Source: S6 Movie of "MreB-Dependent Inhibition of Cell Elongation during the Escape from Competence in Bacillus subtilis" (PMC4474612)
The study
The authors examine the actin-like protein MreB, which helps direct sidewall synthesis in this rod-shaped bacterium, and ask what it does in cells that enter stationary phase and become competent for DNA uptake, and when such cells are returned to fresh medium.

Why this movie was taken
It is a control on the mreB deletion mutant, needed because magnesium affects cell wall mutants. Strain NC161 (mreB deleted, comK-gfp) was injected in exponential phase into a microfluidic chamber that keeps cells in a single focal plane, at 37 °C under a continuous flow of competence medium. Magnesium here is raised above the usual 5 mM; elsewhere the paper uses 25 mM, but the caption gives no value. A companion movie shows the same strain at 5 mM. Single bright-field panel; the GFP fusion, a competence marker, is not imaged. Caption: one image every 5 s for 1 hour; the file has 646 frames, about half of them distinct, so the true interval is uncertain. No clock or scale bar.

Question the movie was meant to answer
How do cells lacking MreB grow, and what shape do they have, in medium with added magnesium?

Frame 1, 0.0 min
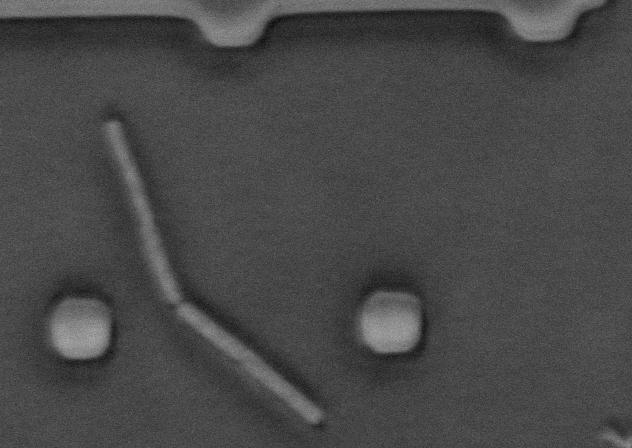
This is a short chain of *Bacillus subtilis* cells that must build a rod without MreB. In wild-type rods, turgor stretches a thick peptidoglycan wall. MreB and its paralogues Mbl and MreBH form short membrane-bound filaments that help direct synthesis along the sidewall, while autolysins cut old wall so that it can expand. FtsZ-directed septa divide the cell, and other autolysins later split the daughters apart. In other work, mreB mutants short of magnesium widen, distort and lyse, whereas high magnesium largely restores rods, probably by restraining wall hydrolysis while Mbl and MreBH still guide insertion. The movie tests whether that rescue holds during growth in competence medium.

At the start the rescue looks good: both arms of the chain are slender, with nearly even width and no bulges or lysed ghosts. The arms meet at a sharp kink with a narrow constriction, most likely a completed septum whose daughters remain attached and can hinge there. The upper arm bends gently, and a slight change of angle midway along the lower arm may mark another septum, so each arm could hold more than one cell; without a membrane stain this is a guess. The square blocks are chamber pillars. One frame cannot show growth, so elongation and width over time are the test.

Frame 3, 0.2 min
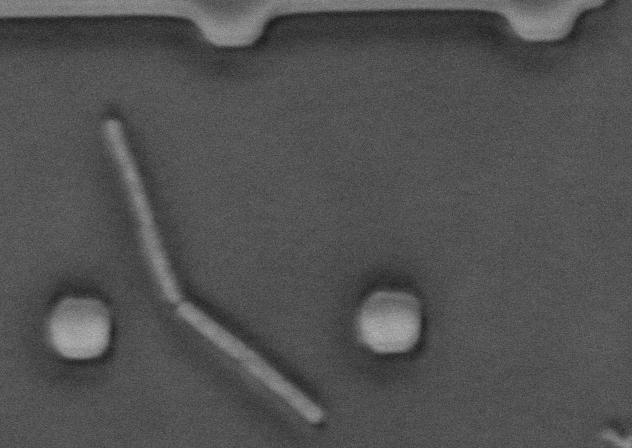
The chain shows no measurable growth, bending or change in width over these roughly ten seconds, and none would be expected. A rod that doubles in 30 to 60 minutes, a plausible range for *B. subtilis* at 37 °C, lengthens by well under 1% in this time, because its wall expands only as fast as new peptidoglycan is inserted and old strands are cut. The slight displacement of the cells is no larger than that of the fixed pillars, so it is stage or image drift.

The stillness is informative in one respect: both arms keep their angle at the kink under continuous flow, so the joined cells are probably held by the shallow chamber. Later changes in the chain's angle are therefore more likely to reflect growth pushing against the joint than loose drifting, though flow could still contribute. Neither arm bulges or suddenly loses contrast, so there is no sign of lysis.

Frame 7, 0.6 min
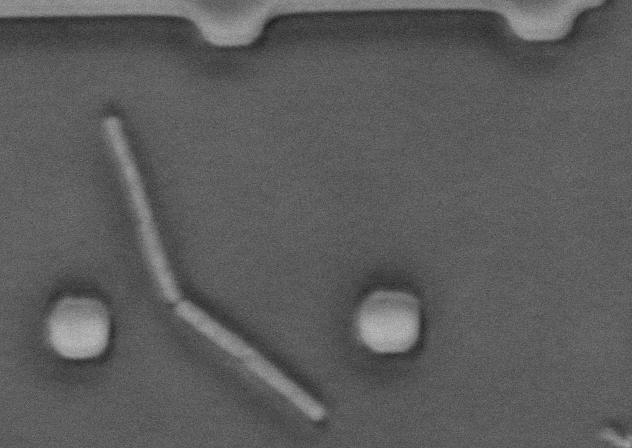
The mutant chain still shows no clear elongation or widening, as expected for roughly 24 seconds of wall growth. The lower arm seems to begin turning about the joint: its free end edges toward the nearby pillar and the arm rotates by a little under a degree, while the upper arm and the joint keep their places against the pillars. That could be a first hint of the arms flexing at their shared septum, but the shift is only a small fraction of a cell width, so I would not yet read it as growth-driven buckling.

The lower arm keeps a faint notch and change of angle close to its midpoint, which strengthens the earlier guess that it is two cells joined by a septum. *B. subtilis* normally places its FtsZ ring at midcell, with the Min system and nucleoid occlusion blocking other sites. Two daughters of similar length would suggest that this placement still works without MreB. The notch varies in clarity with focus, so its sharpness cannot be taken as division progressing. Both arms remain slender and intact.

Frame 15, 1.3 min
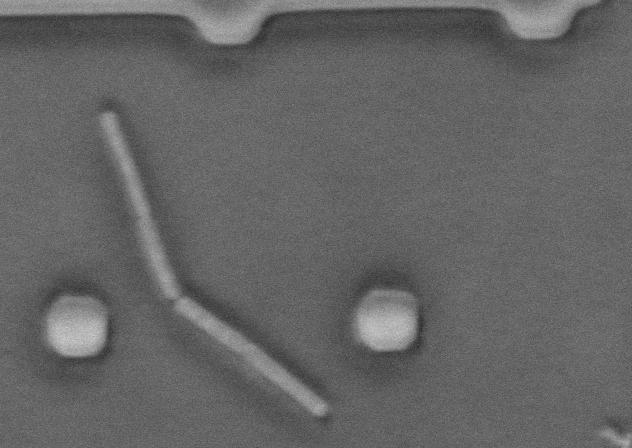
The mutant chain is flexing at its joint while keeping its slender rod form. The lower arm turns by a further 1 to 1.5° toward the upper arm, carrying its free end about a quarter of a cell width toward the nearby pillar, while the upper arm holds its direction. That strengthens the hint of give at the shared septum and argues against the whole chain rotating. What drives it is open: growth against the chamber surfaces, or flow on a hinged arm.

Each arm also gains roughly 1 to 2% over these 40 seconds or so, at the edge of what can be measured. A doubling time of 30 to 60 minutes predicts about 1 to 1.5%, so the near-stillness does not mean that peptidoglycan synthesis has stopped.

The upper arm has a subtle bend near its middle, so it too may be a pair of cells, although a curved single cell remains possible. Neither arm bulges or lyses.

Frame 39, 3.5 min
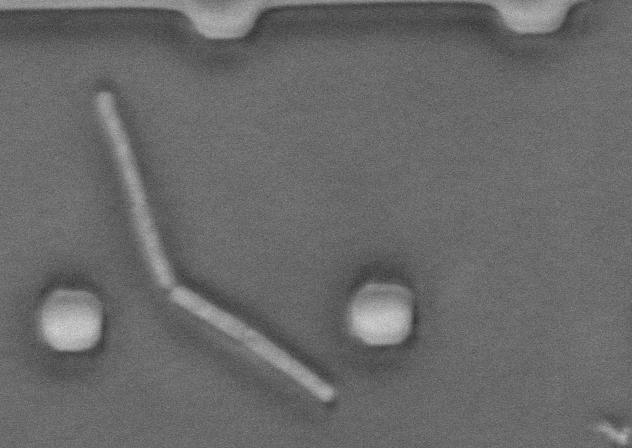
The mutant cells are now elongating measurably, so their sidewalls are expanding along the long axis without MreB. Corrected for drift against the pillars, both free ends have moved away from the shared joint, and each arm is about 4 to 5% longer while its width has not visibly changed. If the time labels hold, this implies doubling in roughly 35 to 45 minutes, though the measurement error is large. Mbl and MreBH probably still guide peptidoglycan insertion, with magnesium restraining hydrolysis, but this movie cannot show either activity.

The lower arm swings about another 3° toward the upper arm, which turns about 1° the opposite way, closing the angle at the kink by some 4°. That again fits a flexible joint between growing cells, although flow may contribute.

The lower arm's midpoint notch recurs at the same site as the arm lengthens, strengthening the case for a septum there. No bulging or lysis is visible.

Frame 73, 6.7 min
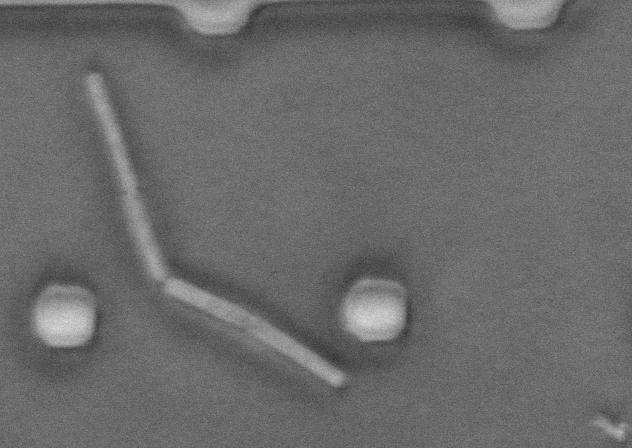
The mutant cells are still elongating: both arms are about 5 to 6% longer than at 3.5 min, with no visible change in width. The doubling time is still roughly 40 minutes if the time labels hold. Without MreB, new wall is therefore still going mainly into length, and turgor is not swelling the sidewall.

The chain is also flexing where cells probably meet. The lower arm swings gradually toward the upper arm, closing the kink by about 5°, and its slight midpoint bend roughly doubles. Its two halves stay nearly straight, with the faint notch at the bend, so a septum with some give is likelier than a curving sidewall. Its free end nears a pillar without touching it, so contact cannot explain the bend; flow or drag on growing cells might. A faint notch now appears midway along the upper arm, favouring two cells there as well, though neither pair separates. No cell bulges or lyses.

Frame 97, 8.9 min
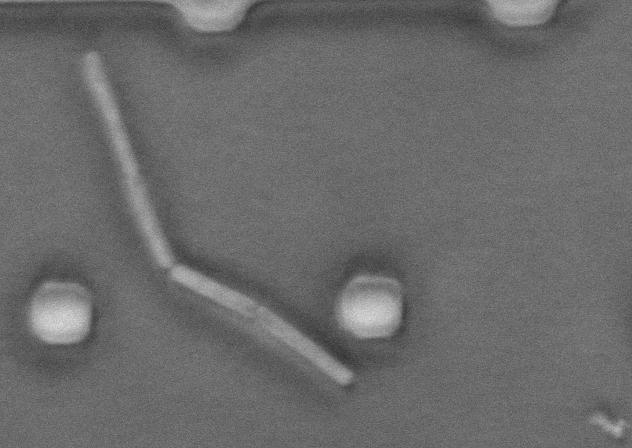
The mutant cells keep elongating at about the same pace: each arm gains roughly 4 to 5% in a little over two minutes, again a doubling time of around 40 minutes if the labels hold. Steady lengthening at roughly constant width suggests that insertion and cutting of sidewall wall remain balanced without MreB. The free end of the upper arm looks slightly broader, but it has also softened in focus, so I would not call it swelling.

The chain has also shifted bodily. From about 7.5 min, with a quick sideways step near 8.2 min, the joint moves most of a cell width toward the chamber border and the nearby pillar, and the main kink reopens by about 4°, reversing its earlier closing. Neither free end yet touches anything, so flow, or a release from friction with the chamber, is likelier than growth alone.

The bend within the lower arm meanwhile grows from about 8° to 11° as straight segments pivot at the notch. A dark line across the cell is clearer there, making a septum very likely. It lies nearer the kink, splitting the arm roughly 44:56, so my earlier "midpoint" and equal daughters were too neat. All cells remain attached and intact.

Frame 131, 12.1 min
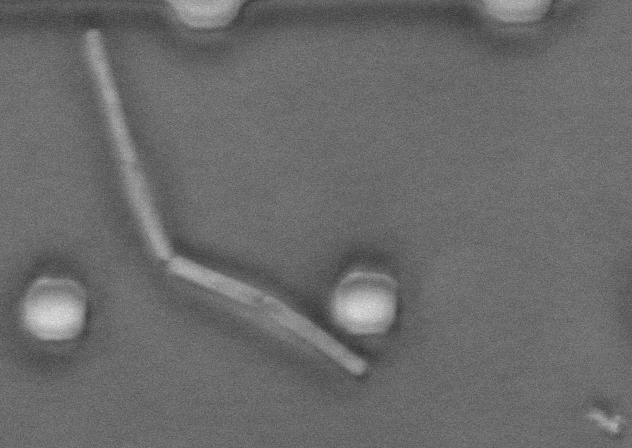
The mutant cells hold their pace: both arms gain about 5 to 6% in length over some three minutes, consistent with a doubling time near 40 minutes if the labels hold. The upper free end is no broader than the rest of the arm, so its earlier widening was probably focus. Without MreB, the cells are still converting turgor and wall synthesis mainly into length.

The main kink closes again by about 4°, while the lower arm's bend stays near 12°, so flexing has shifted back to the joint. The outer lower cell now runs closer to the pillar but still clears it, and the upper tip approaches the chamber edge; either could soon block free growth.

The upper arm's notch is more distinct and lies nearer the kink, so each arm probably comprises a shorter inner and a longer outer cell. Clearer notches could reflect septal maturation, but focus could also contribute. All remain attached and intact.

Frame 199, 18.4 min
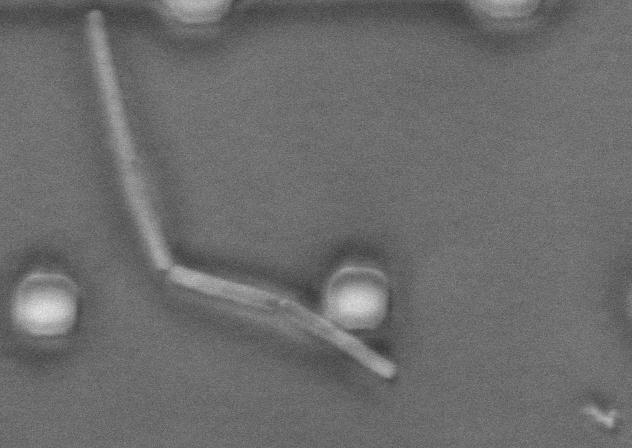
The mutant cells are still growing exponentially as rods. Both arms gain about 11 to 12% over some six minutes, close to a 40-minute doubling if the labels hold, with no visible widening. Sidewall insertion and hydrolysis therefore still seem balanced without MreB.

The upper arm now seems to meet resistance. Its tip enters the shaded chamber border and by about 15 min has almost stopped advancing, yet the arm keeps lengthening at the same rate, so the joint reverses and backs away from the border by about a cell width. Growth pushing off the border region explains this well, though nothing here measures force.

The outer lower cell lies against the pillar, touching it from about 15 to 16 min. It stays straight and slides past as it elongates, so the wall is stiff enough to carry this contact. The chain yields at its septa instead: the main kink closes by about 8°, and the lower bend opens only slightly, from about 13° to 16°. Growth against the pillar could also help fold the chain, but both bends began before contact.

The lower septum looks sharper, perhaps from maturation or early splitting, though bending and focus could do the same. The faint pale streak beside it is probably a diffraction fringe, not a bulge. No cells separate or lyse.

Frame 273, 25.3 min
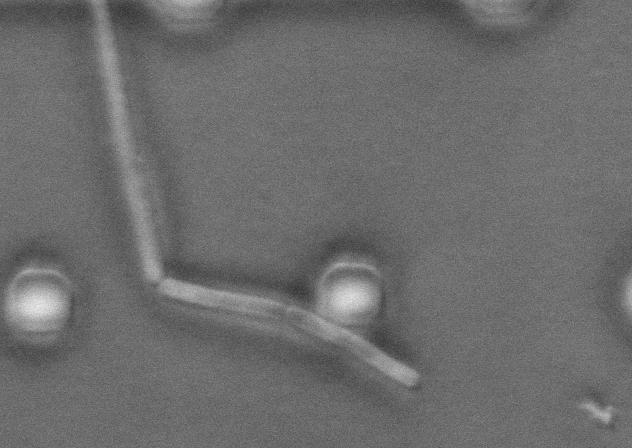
The mutant cells keep growing as rods at an undiminished rate. The lower arm lengthens by about 12% in seven minutes, still close to a 40-minute doubling if the labels hold, without visible widening. Its septum continues to split it about 46:54, so inner and outer cells are elongating at similar relative rates even though only the outer one rubs against the pillar. Contact therefore does not measurably slow sidewall expansion. The upper tip leaves view by about 19.6 min, so that arm's total growth can no longer be measured.

The chain again yields mainly at the kink, which closes by roughly 10 to 12°, while the bend at the older lower septum does not grow. The joint keeps backing away from the chamber border and the upper arm straightens. Near 19.3 min the upper arm also steps sideways by about a third of a cell width within a few images, too fast for growth, as if it slipped where it meets the border. Growth against resistance there remains the simplest account, but flow or pillar contact could contribute. The outer lower cell now bends very slightly by the pillar; elastic bending or a forming septum could explain that. No separation or lysis is visible.

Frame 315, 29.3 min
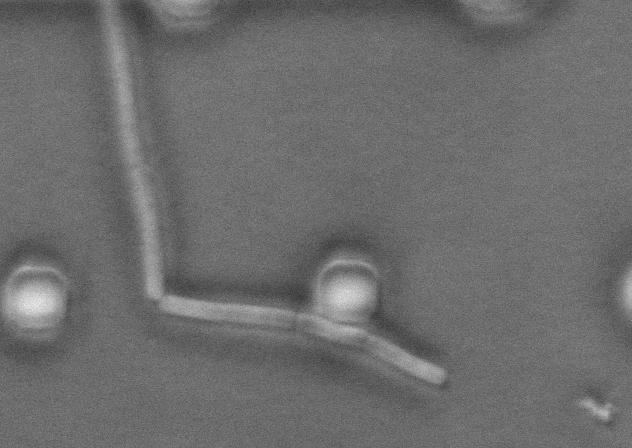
The mutant cells are still growing as intact rods. The lower arm gains about 6 to 7% in four minutes, again close to a 40-minute doubling if the labels hold, with its septum still near 47:53 and no visible widening.

The main change is in the outer lower cell, which now bends by about 11° instead of roughly 6 to 7°, at a point near its middle. The bend at the older septum eases, and the pieces either side of the new bend stay nearly straight with a notch between them that becomes distinct from about 27 min. That favours a new midcell septum forming without MreB. The bend lies at the pillar's edge, however, so leverage on an undivided cell remains possible.

The main kink closes by another 10° or so, faster than before. The joint keeps backing away from the chamber border, and the upper arm flexes slightly near its own notch. Near 27.8 min the part of the upper arm by the border jumps sideways by about half a cell width, so the arm probably catches and slips there. All of this fits an arm elongating against resistance beyond view, though flow could contribute. No cell separates or lyses.

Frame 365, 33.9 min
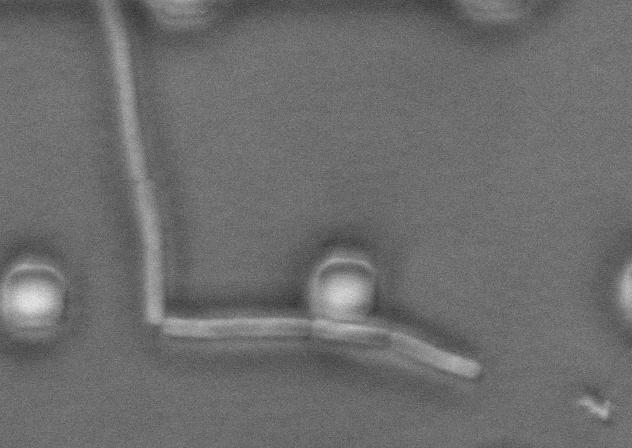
The mutant cells keep elongating as rods and very probably have a new septum in the outer lower cell. The bend there was at the pillar's edge, but it has now travelled well beyond the pillar as the cell slides past, keeping its place about 45% along that cell and its angle of roughly 10 to 13°. A bend caused by leverage should have stayed at the contact point, so a cell-fixed division site is now the better reading. FtsZ-directed division therefore probably continues without MreB.

The lower arm gains about 8 to 9% in 4.6 min, still fitting a 35 to 40 minute doubling if the labels hold, with no visible widening. Most rotation remains at the main kink, which closes another 10° to nearly a right angle. In the upper arm, both notch and joint retreat from the border, the joint farther. That fits both upper cells growing against resistance beyond view, although flow could help. No cell separates or lyses.

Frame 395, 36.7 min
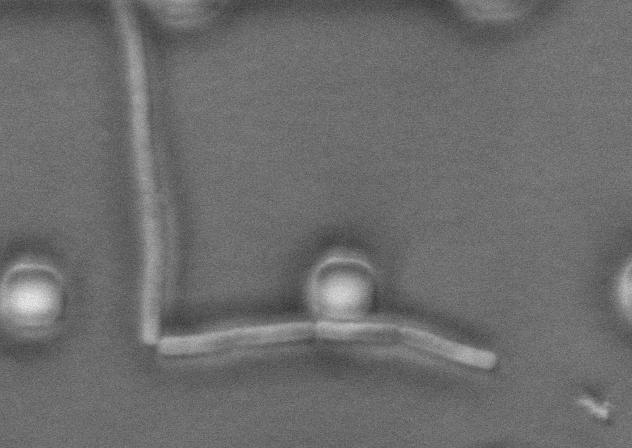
The mutant chain is now levering around the pillar as its cells keep elongating. The joint retreats from the chamber border while the far tip swings the opposite way, with the older lower septum staying near the pillar. A push delivered along the upper arm, pivoting on that pillar, explains this better than flow carrying the whole lower arm one way.

The upper arm moves jerkily as well. Near 35.1 and 36.1 min the part by the border jumps sideways, by about a third and then half a cell width between successive images, while the lower arm hardly stirs. Growth cannot be that fast, so the arm is probably catching and slipping at or beyond the border as strain builds; a pulse of flow should have moved the lower arm too.

The main kink closes another 8 to 10°, to slightly under a right angle. The newer septum's bend stays near 13 to 15° and the older one's near 10°. The inner lower cell now curves faintly near its middle, either elastically or at a first sign of its own septum.

The lower arm gains 5 to 6% in 2.8 min at constant width, so rod growth continues undiminished without MreB. No cell separates or lyses.

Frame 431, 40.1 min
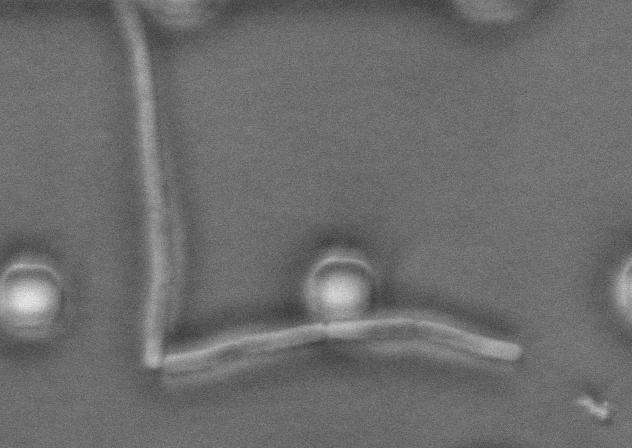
The mutant chain keeps growing as rods and folding around the pillar. The lower arm gains about 7% in 3.4 min, a doubling time near 35 minutes if the labels hold, with no visible bulging. Its softened, double-edged look reflects focus, so fine width changes cannot be judged.

The joint retreats steadily from the chamber border and the kink closes by about 7°. The far tip makes most of its opposite swing in the first half-minute, then mainly slides outward. The older septum, now beneath the pillar, changes little in angle, while the newer one bends a few degrees more, which weakens my suggestion that it is stiffer. The upper arm also bows slightly more, as expected if it is compressed.

The inner lower cell keeps a faint dark gap and bend about 42% along its length, which favours a nascent septum over elastic curving, though focus leaves this uncertain. At the kink, the blunt poles seem to meet only near one corner, so autolysins have probably split much of that septum. No cell detaches or lyses.

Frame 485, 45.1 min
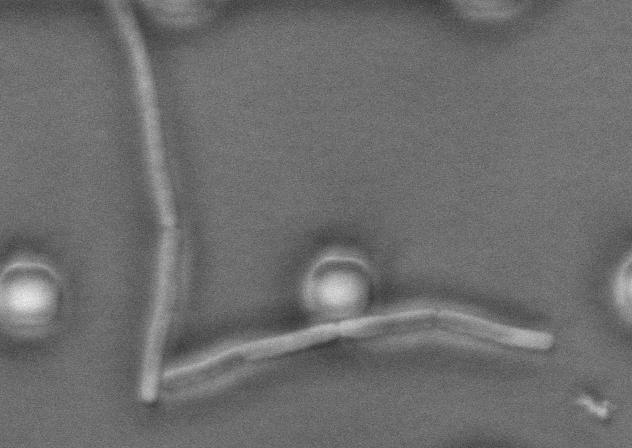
The mutant chain has probably split into two at its main kink, the last step of daughter separation. At 40.1 min the two blunt poles still met near one corner. From about 41 min the inner upper cell's pole slides past the lower arm's end, overshooting it by more than a cell width by about 43 min, while the lower pole stays put or recoils slightly. Autolysins probably thinned the remaining wall link and the growth-driven push broke it. The lower arm is later carried along again, so side contact or a thin unseen tether may persist.

The upper arm is still advancing from the chamber border, and it now buckles at its notch, from about 6° to 16°, mostly after 43 min, making a septum there very likely. The inner lower cell keeps its bend and gap near 45% of its length, strengthening the case for a nascent septum.

The lower arm gains about 10% in 5 min at constant width, a doubling time of 35 to 40 minutes. No cell bulges or lyses.

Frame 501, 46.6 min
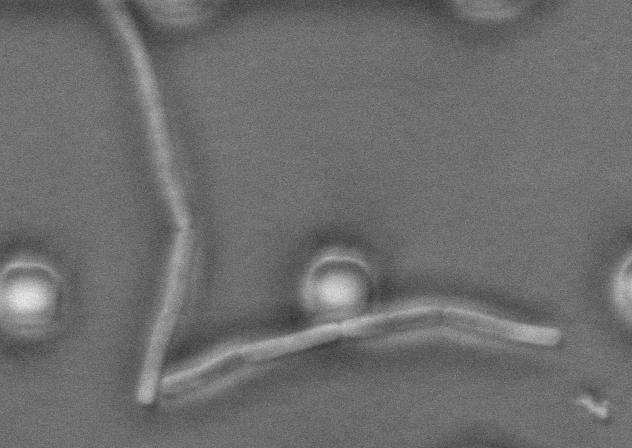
The upper pair of mutant cells is buckling under its own growth, now fast enough to see within 1.5 min. The bend at their notch opens steadily from about 16° to 27°, carrying the notch sideways by about a cell width, while the inner cell's pole hardly moves. Earlier this pole was advancing. It is therefore now probably held, by the lower arm's side, a residual tether or friction with the chamber, so added length goes into the fold. The outer upper cell also curves more near the border, as a compressed rod would, though flow could contribute. The sharp bend at the notch further supports a septum acting as the weak point.

The two arms' poles stay side by side, so this interval neither confirms nor undoes their probable separation.

The lower arm gains 2 to 3% at constant width, still consistent with a doubling time of 35 to 40 minutes, mostly by sliding its far tip outward while its older septum stays by the pillar. No cell bulges or lyses, so rod-shaped growth without MreB persists under visible bending.

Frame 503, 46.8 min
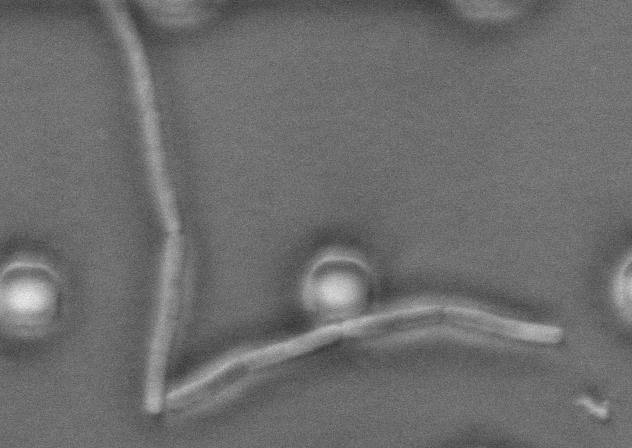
The upper pair of mutant cells abruptly releases part of its buckle, a spring-like recoil that growth cannot explain, since a 35 to 40 minute doubling adds only about 0.3% in these roughly ten seconds. The bend at the notch drops from about 27° to 19°, the notch swings back by more than half a cell width, and the inner cell's pole jumps forward by a similar distance. This supports my view that the pole was held while growth stored elastic strain in the walls; the hold has probably slipped. Notch and pole move sideways in opposite directions, so flow alone fits poorly.

The lower arm's end is carried along, slightly farther than the upper pole, and its inner cell bends several degrees more at the suspected nascent septum while the older septum stays by the pillar. The two arms are therefore still mechanically coupled, by side contact or a residual tether, so their separation may be incomplete. The rods survive this jolt without bulging or lysing.

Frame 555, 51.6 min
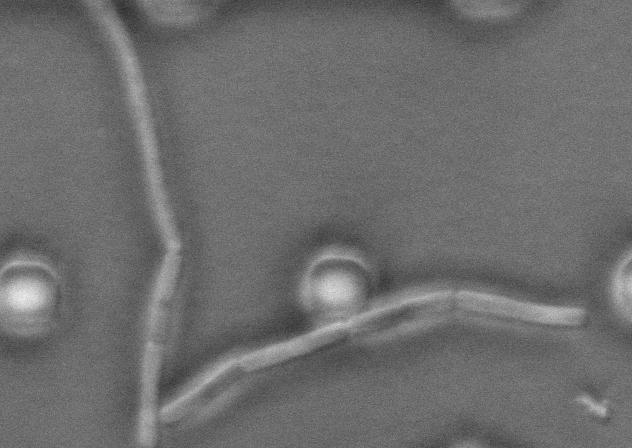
The mutant cells keep growing as rods, and the inner upper cell now very probably has its own septum. A faint dark line is first discernible close to its midpoint at about 49 min and is clear by 51.5 min, with a bend beside it. If so, division is continuing in several cells without MreB.

That cell gains about 10% and the lower arm 8 to 9% in 4.8 min, still a 35 to 40 minute doubling with no visible widening. The older notch above it folds again, by some 10°, until a second, smaller release at 51.4 to 51.6 min, when the notch swings back by nearly half a cell width and the pole edges forward. The upper pair is therefore probably still loading and slipping. The inner cell's pole advances to the edge of view and slides nearly a cell width farther past the lower arm's end, which argues against the short tether I considered and favours completed separation with side contact.

The lower arm pivots further on the pillar. Its newer septum shows as a clearer cross-line and the bend at its suspected nascent septum roughly doubles to 14°, consistent with maturing septa, though focus and loading contribute. No cell bulges or lyses.

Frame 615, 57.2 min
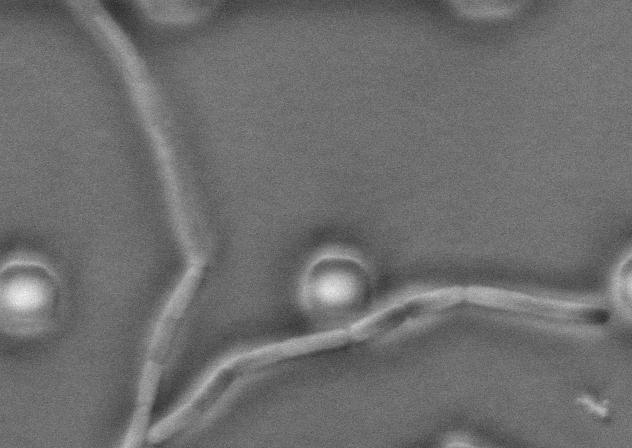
The mutant cells keep elongating as rods, and their chains now buckle in a zigzag at cell junctions. The lower arm gains about 11% in 5.6 min and the visible half of the inner upper cell a similar amount, a doubling time near 36 minutes with no clear widening; the upper arm's softer, broader look is focus.

The lower arm's inner bend grows from about 14° to 28° or more. The older septum, beside the pillar, straightens and then bends the opposite way by about 7°, mostly after 54 min, showing that it hinges both ways. Growth against side contact and the pillar could produce this compression, though flow may help. The upper notch also folds further, by roughly 10°.

The inner upper cell's cross-line is clearer and has travelled with the cell, supporting a septum. Faint cross-marks also sit near the middles of the outermost lower cell and the cell just beyond the older septum, perhaps the next round of division, though focus fringes could mimic them. The far tip darkens as it nears another pillar and changes abruptly near 55.4 min, when the whole outermost cell turns double-edged, so tilt is likelier than shading. It is still advancing, and no cell bulges or lyses.

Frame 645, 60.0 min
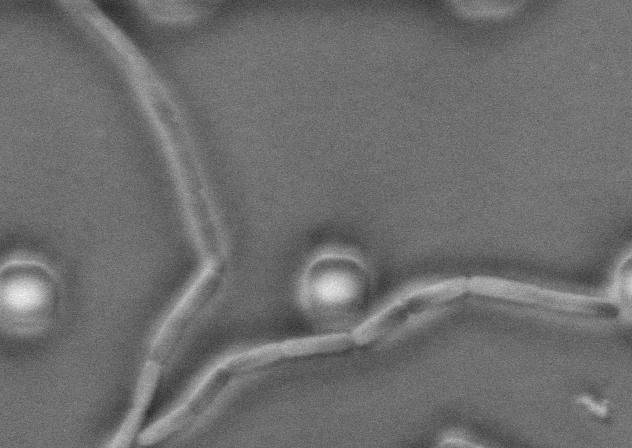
The mutant cells are still growing as rods at the end of the hour: the lower arm gains 4 to 5% in 2.8 min and the upper half of the inner upper cell a similar amount, compatible with the earlier doubling time, without clear widening. Its cross-line hardly advances, so the cell's growth now goes mainly into the upper fold, which opens by about another 10° as the notch moves outward. Resistance beyond view or side contact with the lower arm probably holds the cell. The outer cell's double-edged look suggests tilt or focus, not swelling.

The lower zigzag also deepens: the older septum's reversed bend roughly doubles to 13°. The far tip reaches the next pillar's edge, which may soon add compression, but the zigzag began earlier.

With added magnesium, cells lacking MreB thus elongate and very probably divide as slender rods, with no bulging or lysis. Preserved wall synthesis and restrained hydrolysis remain inferred, and competence is untested.

